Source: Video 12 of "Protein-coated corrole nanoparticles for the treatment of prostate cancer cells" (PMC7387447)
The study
The authors coat a fluorescent gallium corrole, (2)Ga, with human serum albumin (HSA) to make nanoparticles, add them to cultured human DU-145 prostate cancer cells, and examine how the cells and particles interact.

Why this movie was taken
It is part of a test of the role of HSA. Live cells received nanoparticles (20 µM) whose HSA coat carries the green dye FITC, so cargo and coat can be followed separately. This movie is the (2)Ga channel, shown in greyscale: brightness reports the corrole's own fluorescence. A companion movie shows the HSA-FITC channel of the same field. Single panel; untreated cells are not shown. The printed clock runs from 00:00 to 20:00 min over 21 frames, about 1 min apart if evenly spaced. The companion's legend says 10 minutes and a ×10 objective on an IN Cell Analyzer 2000, so length and magnification are unsure. No scale bar.

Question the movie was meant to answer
How is the corrole signal distributed relative to the cells after the particles are added, and does this change with time?

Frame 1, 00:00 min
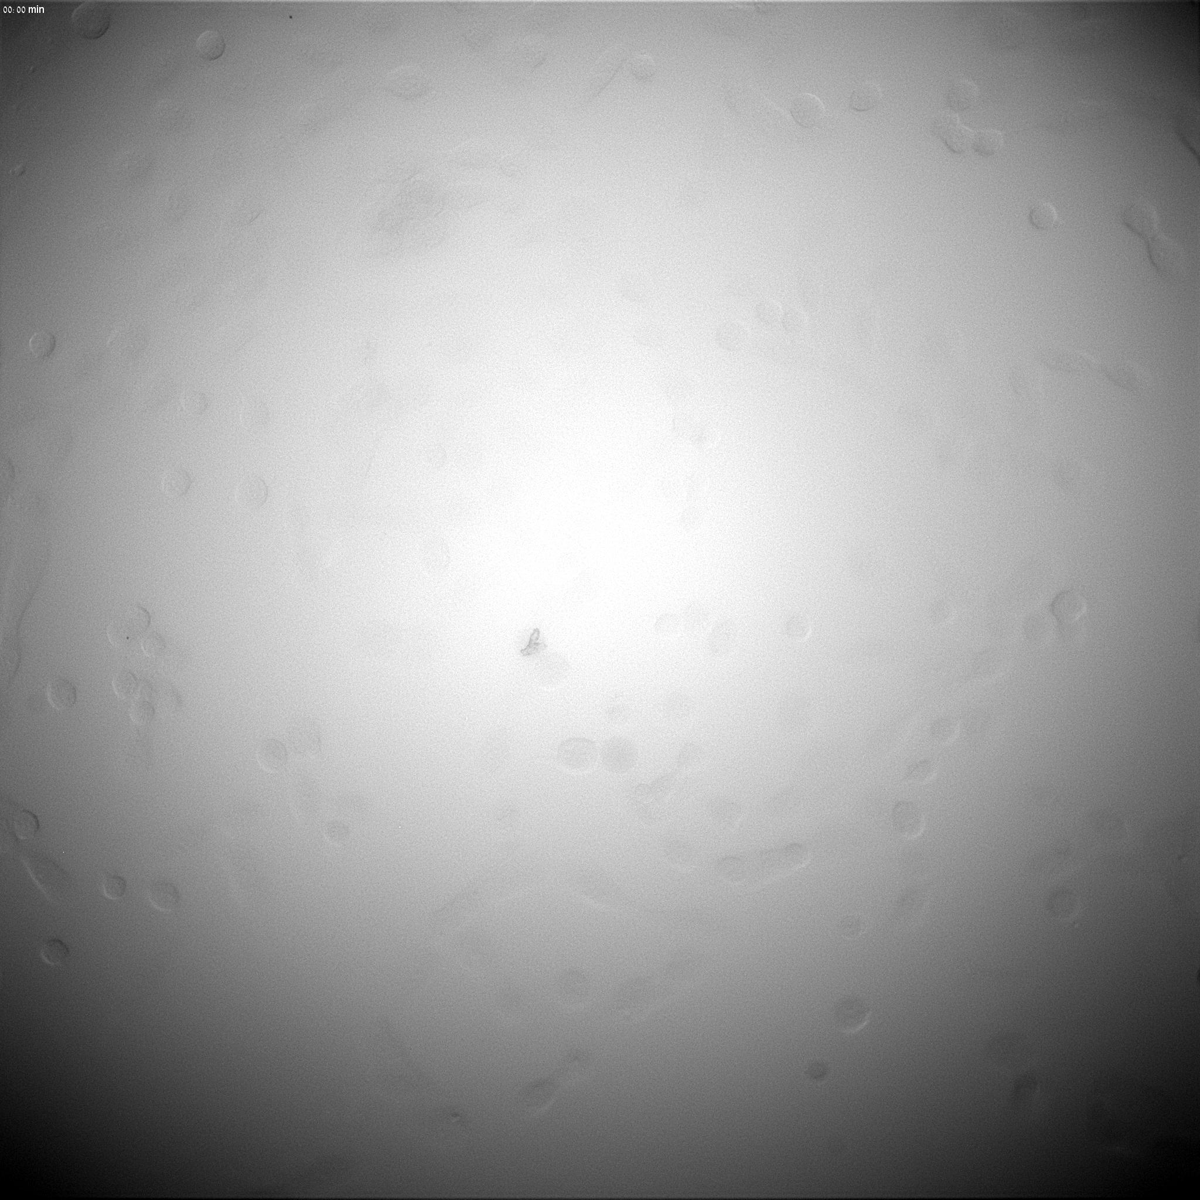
DU-145 cells are adherent human prostate carcinoma cells, here bathed in nanoparticles made of a gallium corrole core wrapped in human serum albumin. The corrole is hydrophobic, so the albumin keeps it dispersed in water and probably governs how cells meet it. In other cells, albumin-coated particles bind surface receptors or adsorb to the membrane, then enter by endocytosis over minutes to hours; free corrole might instead partition straight into membranes. Packing also matters: emission of this corrole is strongly quenched inside albumin particles (PMC6381154), so brightness can report release as well as amount. This channel reports only the cargo.

At the start, the corrole is mainly outside the cells. A diffuse signal fills the space around them, while most cells are slightly darker bodies or faint relief-like outlines, without bright internal spots. That fits particles suspended in the medium and not yet concentrated by cells, although refraction in a glowing bath draws some of the outlines, and near saturation centrally could hide weak uptake. Many cells are spread or elongated, some joined in chains, as healthy adherent cells would be. Many others are already round, through loose attachment, division or stress; one frame cannot say which, nor whether the particles caused it.

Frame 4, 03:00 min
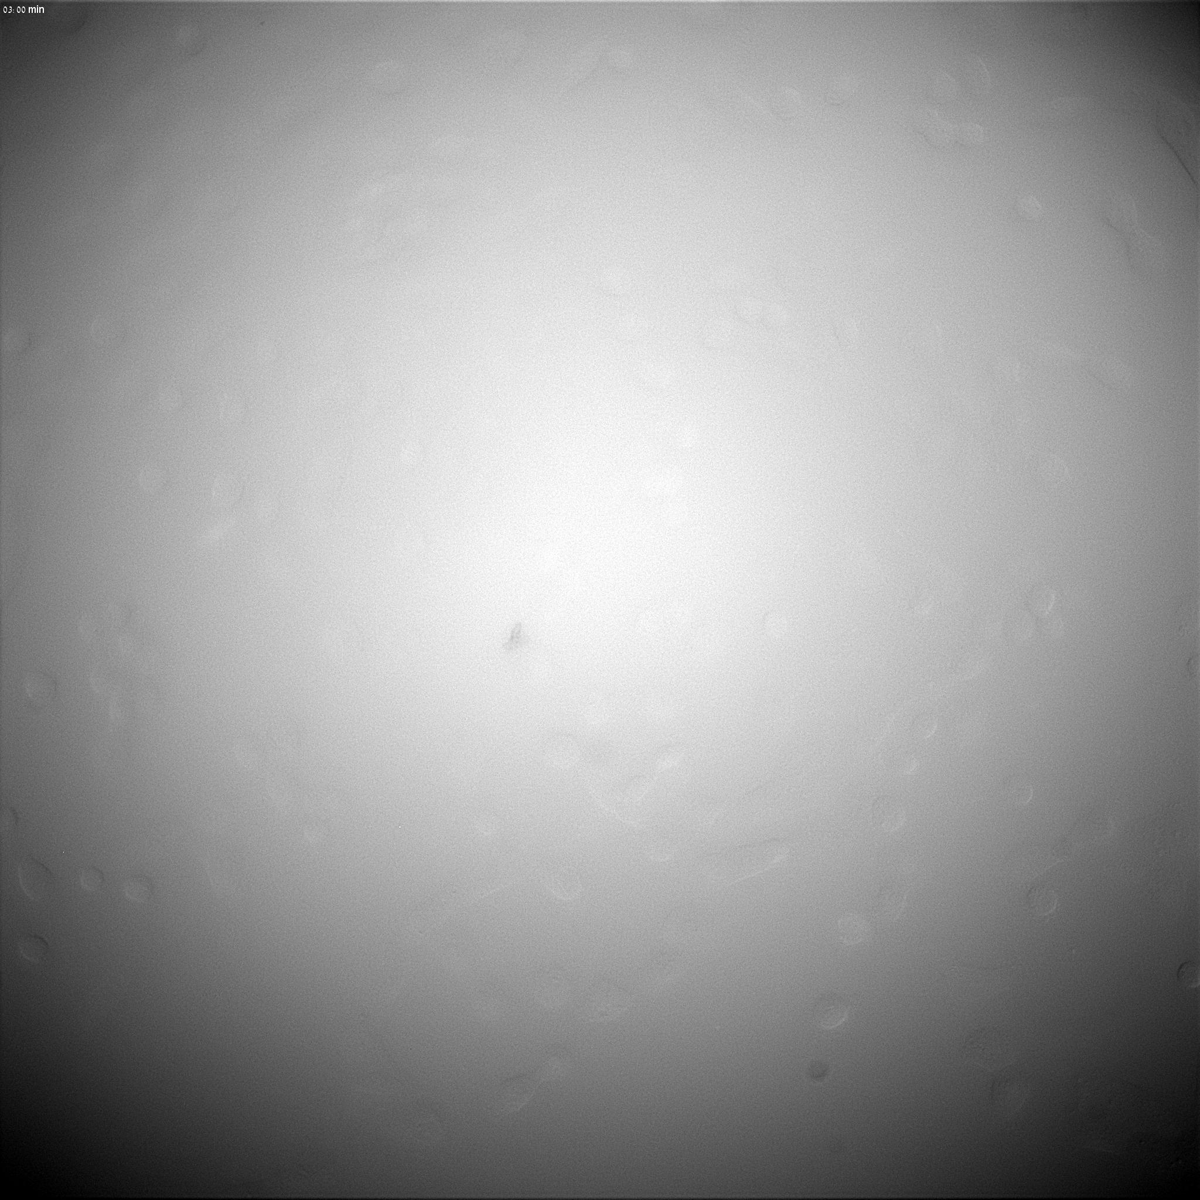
The DU-145 cells have begun to gain corrole signal relative to the bath. Over three minutes most turn from darker than their surroundings to level with them or slightly brighter, including several round cells near the middle. The gain is small, typically under 1% of the bath, and uneven: one round cell toward the lower edge already exceeds its surroundings by several percent after a minute. A bright elongated body that appears within the first minute is not a cell loading in place; it drifts past its neighbours and probably arrived already labelled.

Such speed suggests that particles are adsorbing to the cell surface or that corrole is passing from albumin into membranes, probably with early endocytosis. Corrole freed from its packed core would also be less quenched, so release could brighten cells without much mass moving. The glow is diffuse, so surface and interior cannot be separated. The bath dims slightly after the first minute, and focus softens, which may add to the reversal. Attached cells jump together in the first minute, a stage movement rather than migration. Some spread cells in the lower chain begin pulling in their processes and rounding, an early loss of adhesion or a contraction.

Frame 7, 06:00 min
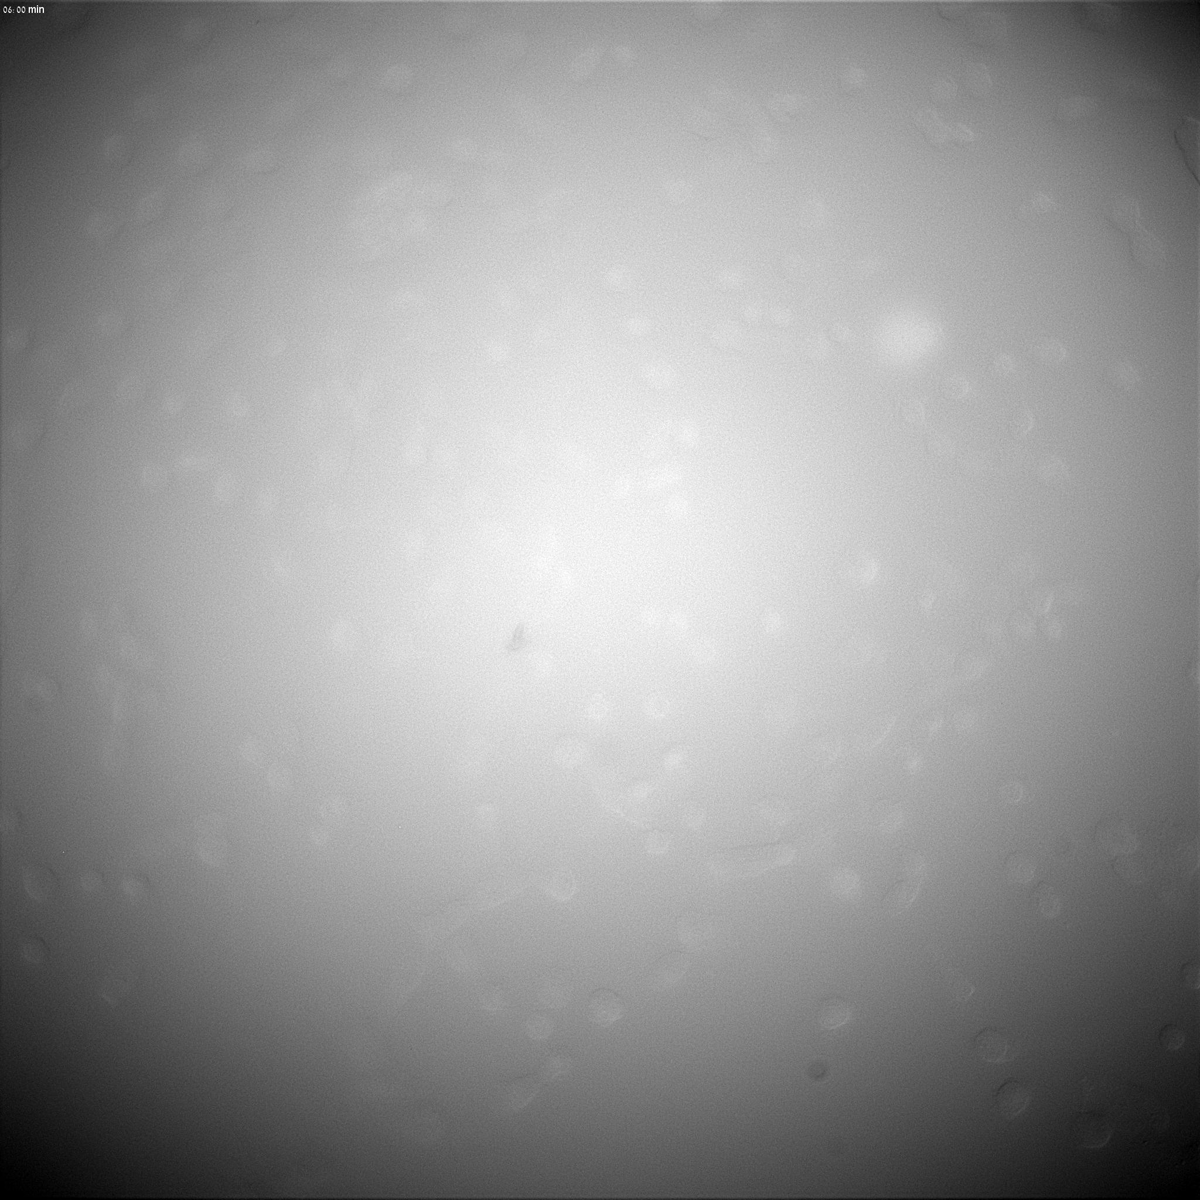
The DU-145 cells continue to gain corrole signal relative to the bath, and many also let go of their substrate. By six minutes more than half of the cells that can be followed stand brighter than their surroundings, including the cluster in the upper part of the field. The rise is gradual, as expected if particles keep binding or corrole keeps passing into membranes. Part of it is only relative, because the bath dims by a few percent. The glow stays diffuse, so entry into vesicles is unproven.

Meanwhile spread cells retract. One broad, barely visible cell toward the lower right collapses within the last minute into a narrow wedge, and others in the lower chain shorten toward round bodies. That speed suggests contraction of the cortex or loss of adhesions, probably a stress response, though untreated cells are not shown. Retraction concentrates the same corrole in a thicker body, so it can brighten a cell without new uptake. A few bodies drift about two cell diameters past stationary neighbours, too fast for crawling, so they are floating or loosely attached. A large, blurred bright body also arrives in the last minute, probably a particle aggregate or a loaded floating cell, not sudden uptake.

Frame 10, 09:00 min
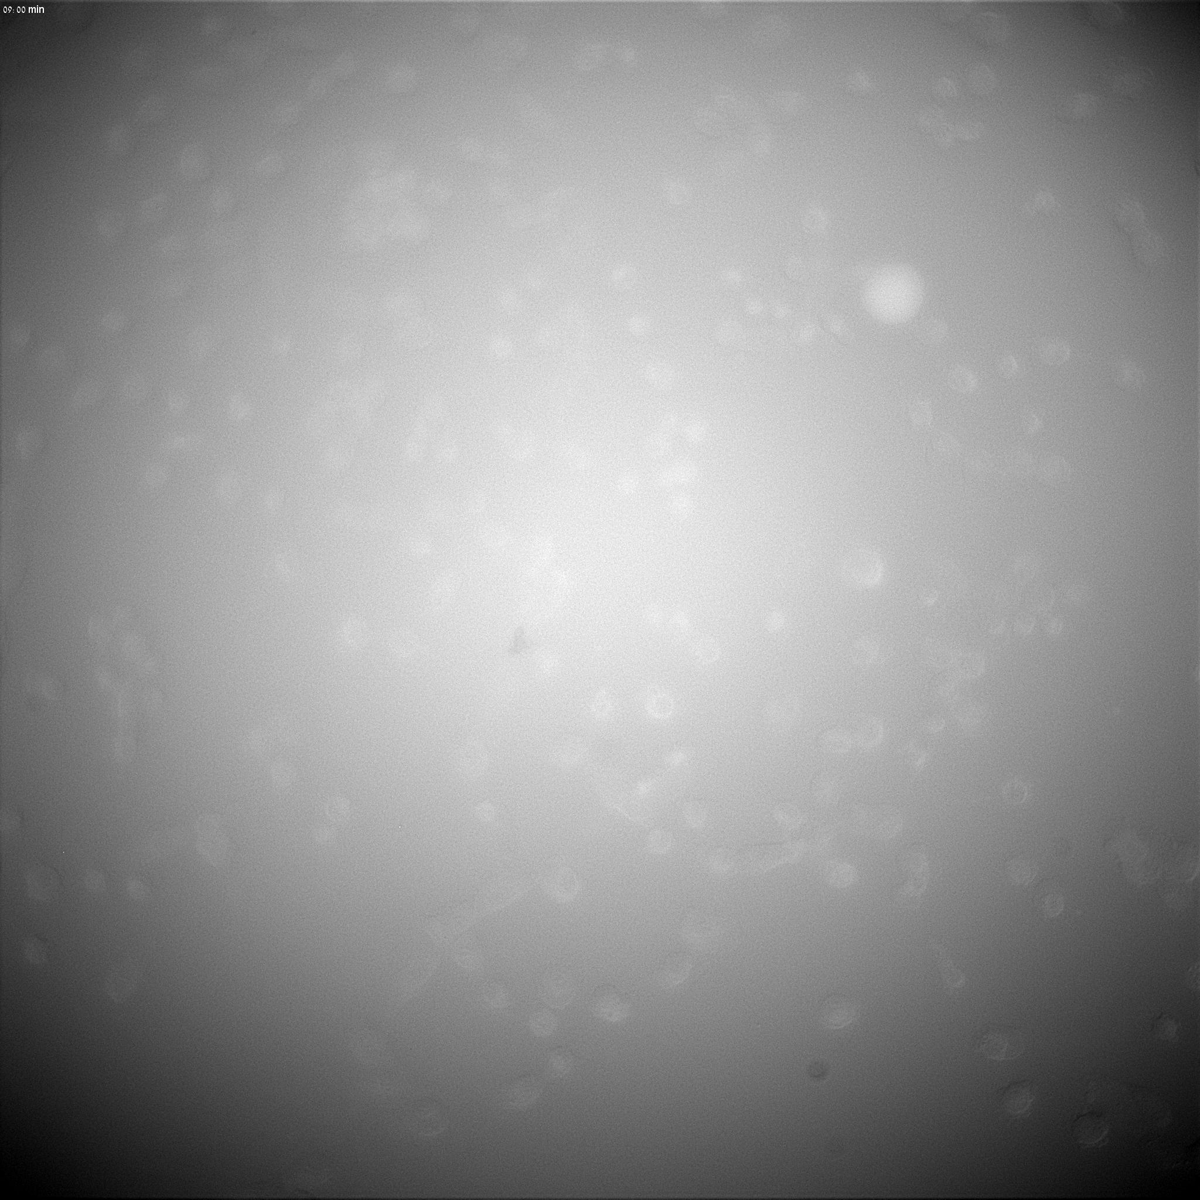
The DU-145 cells continue to gain corrole signal, and in some it now has a peripheral pattern. A round cell below the centre gains a bright ring around a dimmer middle, strengthening gradually from seven to nine minutes, and a larger round cell nearby develops a bright crescent. The ring, slightly narrower than the cell first appeared, has a faint halo outside it, so it may lie around a nucleus that excludes corrole rather than at the plasma membrane; in DU-145 this corrole collects in endoplasmic reticulum and lysosomes after a day (PMC6381154). Refraction could contribute, especially to the one-sided crescent.

The companion coat channel of the same field adds the key contrast. Most cells are still dark there, so they keep bulk labelled albumin out while already holding corrole signal: cargo appears to pass where the coat does not, although a little particle-bound coat could be missed. The ringed cell and the crescent cell are exceptions. Both lose that dark interior between about seven and nine minutes, so their patterns build as their membranes become leaky.

The bath dims further. The large bright body sharpens and shifts mainly in the first minute, then moves little, consistent with an aggregate or loaded floating cell changing depth.

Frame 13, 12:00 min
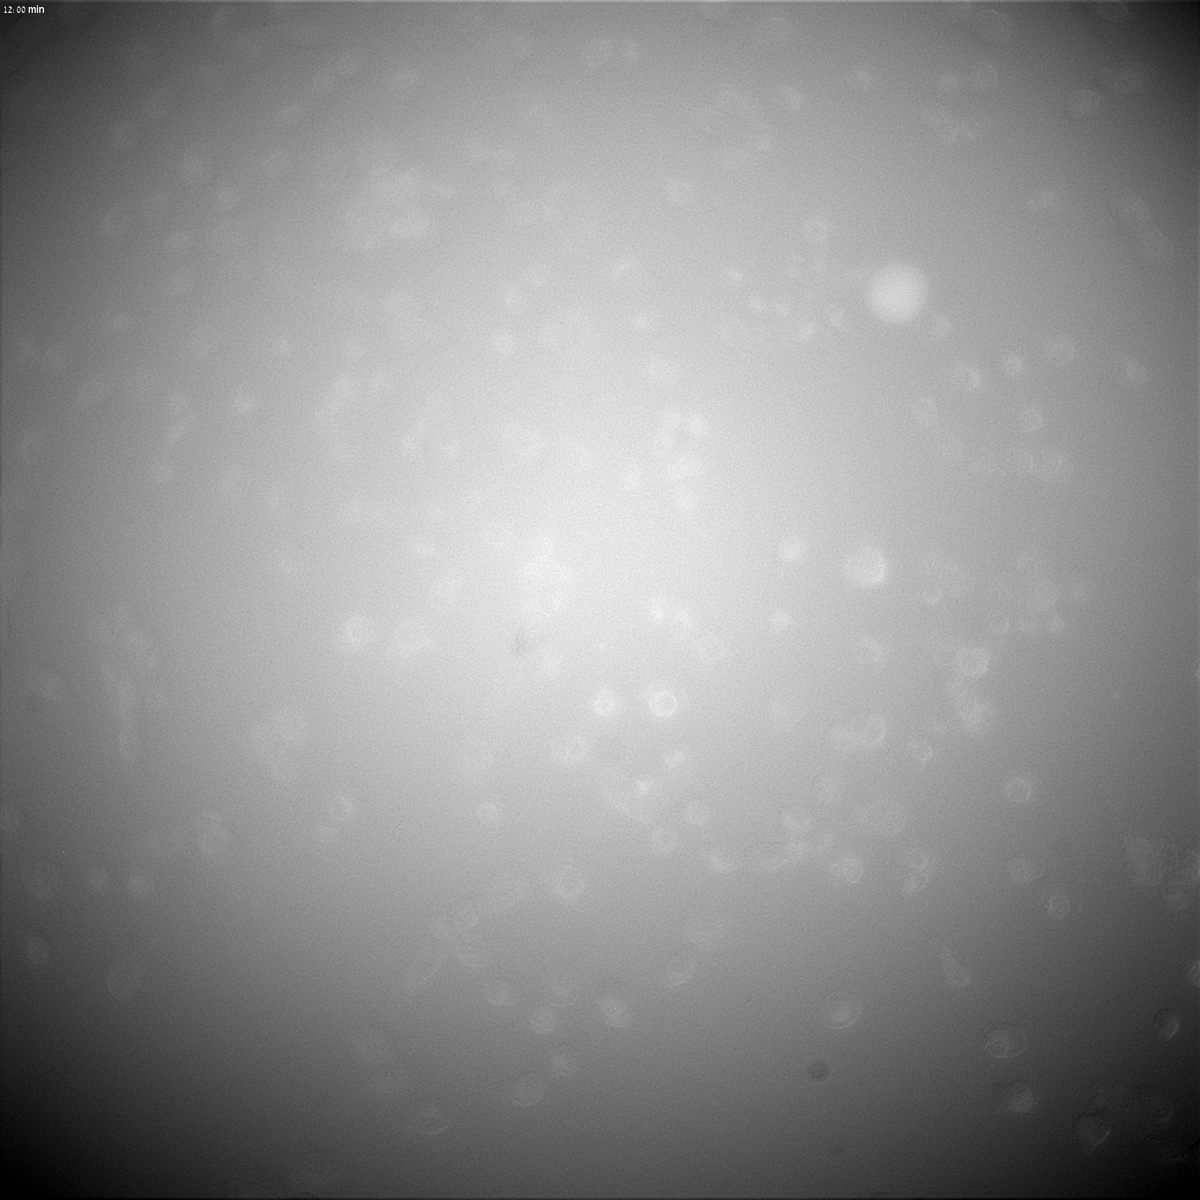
The DU-145 cells keep gaining corrole signal, but now unevenly, as expected if they differ in the state of their membranes. The ringed round cell below the centre develops a brighter, nearly closed rim, its close neighbour and a pair just above brighten, and several cells toward the left and right also stand out more. The bath dims little now, so relative contrast alone explains these gains less well. In the companion coat channel, the neighbour stops excluding albumin at about ten minutes, just as its corrole begins to climb, while most cells still shut the coat out.

Meanwhile a few round cells in the upper half become fainter or softer, probably through slight movement, changing depth or swelling that dilutes what they hold. Most of these still exclude albumin.

Rims now show on more round cells, which favours corrole at membranes or in cytoplasm around a dim nucleus. Light bent at cell edges remains possible, and no vesicles are resolved.

A compact bright cell right of centre appears within the first minute and then stays, so it drifted or settled in already labelled; it too excludes the coat while holding corrole. The large bright body keeps its place among its neighbours, so it may have come to rest.

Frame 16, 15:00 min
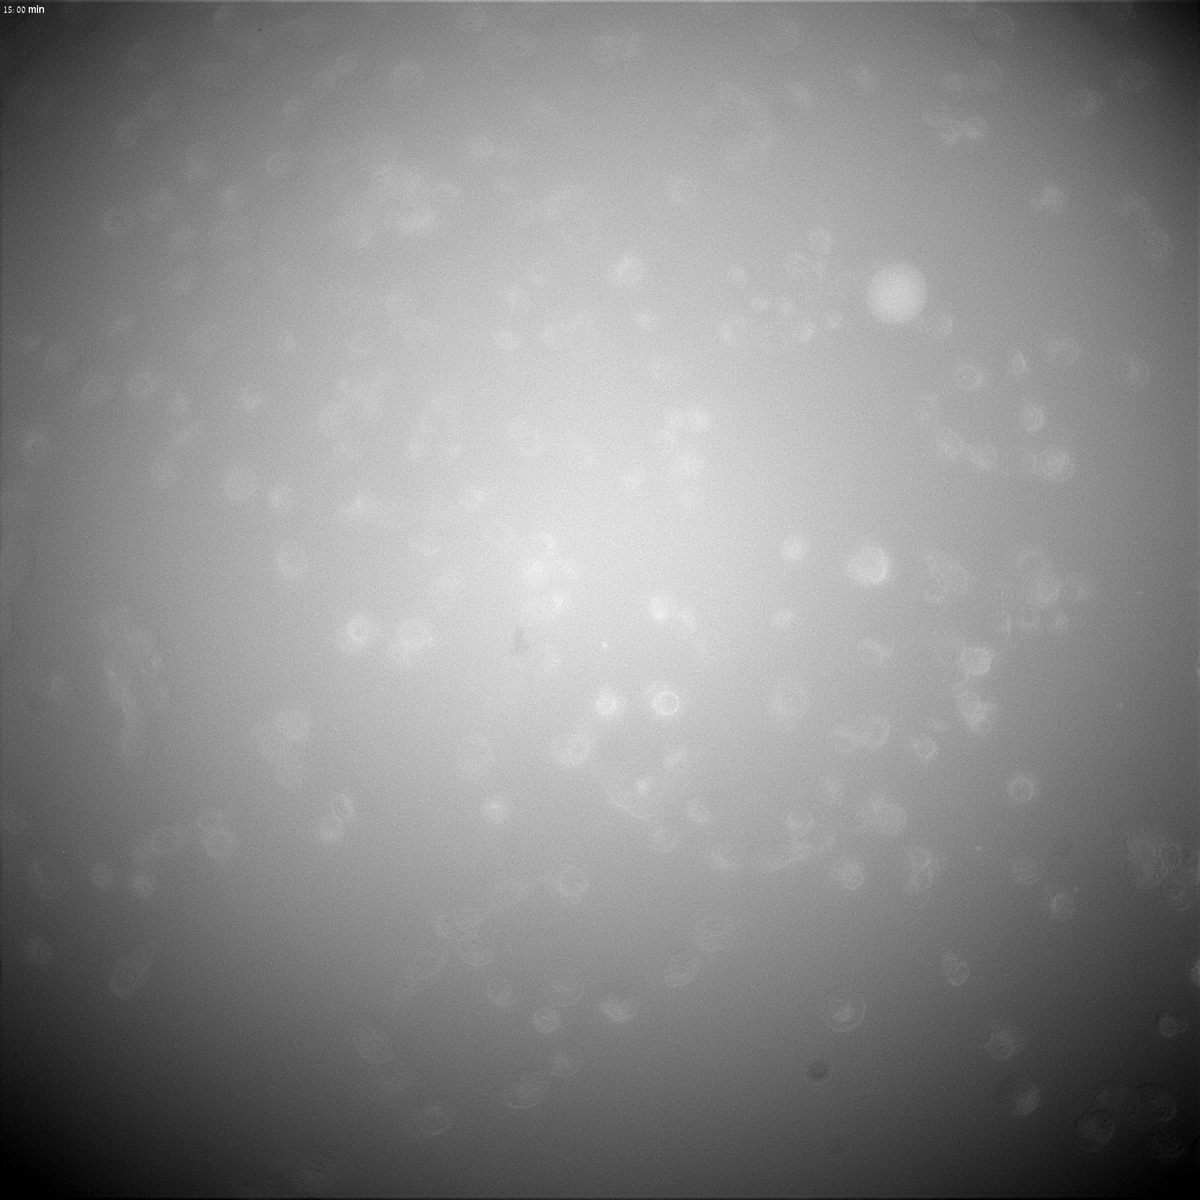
The DU-145 cells still hold more corrole signal than the bath, and some begin to swell. A round cell toward the lower edge now carries a thin, widening outline around a bright core, as if its membrane were lifting away from the corrole-rich interior. In the companion coat channel the same cell is a dark disc that has grown from about one cell diameter at seven minutes to roughly a third wider, so it is ballooning while still excluding albumin. Water entry after loss of volume control would produce this; in other work a related gallium corrole in transferrin-coated particles rapidly induced necrotic and apoptotic death in DU-145 (PMC9841519).

The strongly ringed cell keeps gaining at about its earlier pace, so it has not reached balance, and its close neighbour resolves from a blob into a small ring. Several round cells toward the lower right gain clearer edges; sharper focus or refraction could help.

A pale round cell left of centre becomes distinct in the last two minutes. It was there from the start and did not drift in: the companion shows it losing its exclusion of albumin over the same two minutes, so it probably brightens because its membrane fails. The bath dims again, so some gain is relative. A pinpoint near the ringed pair sharpens, perhaps a particle aggregate.

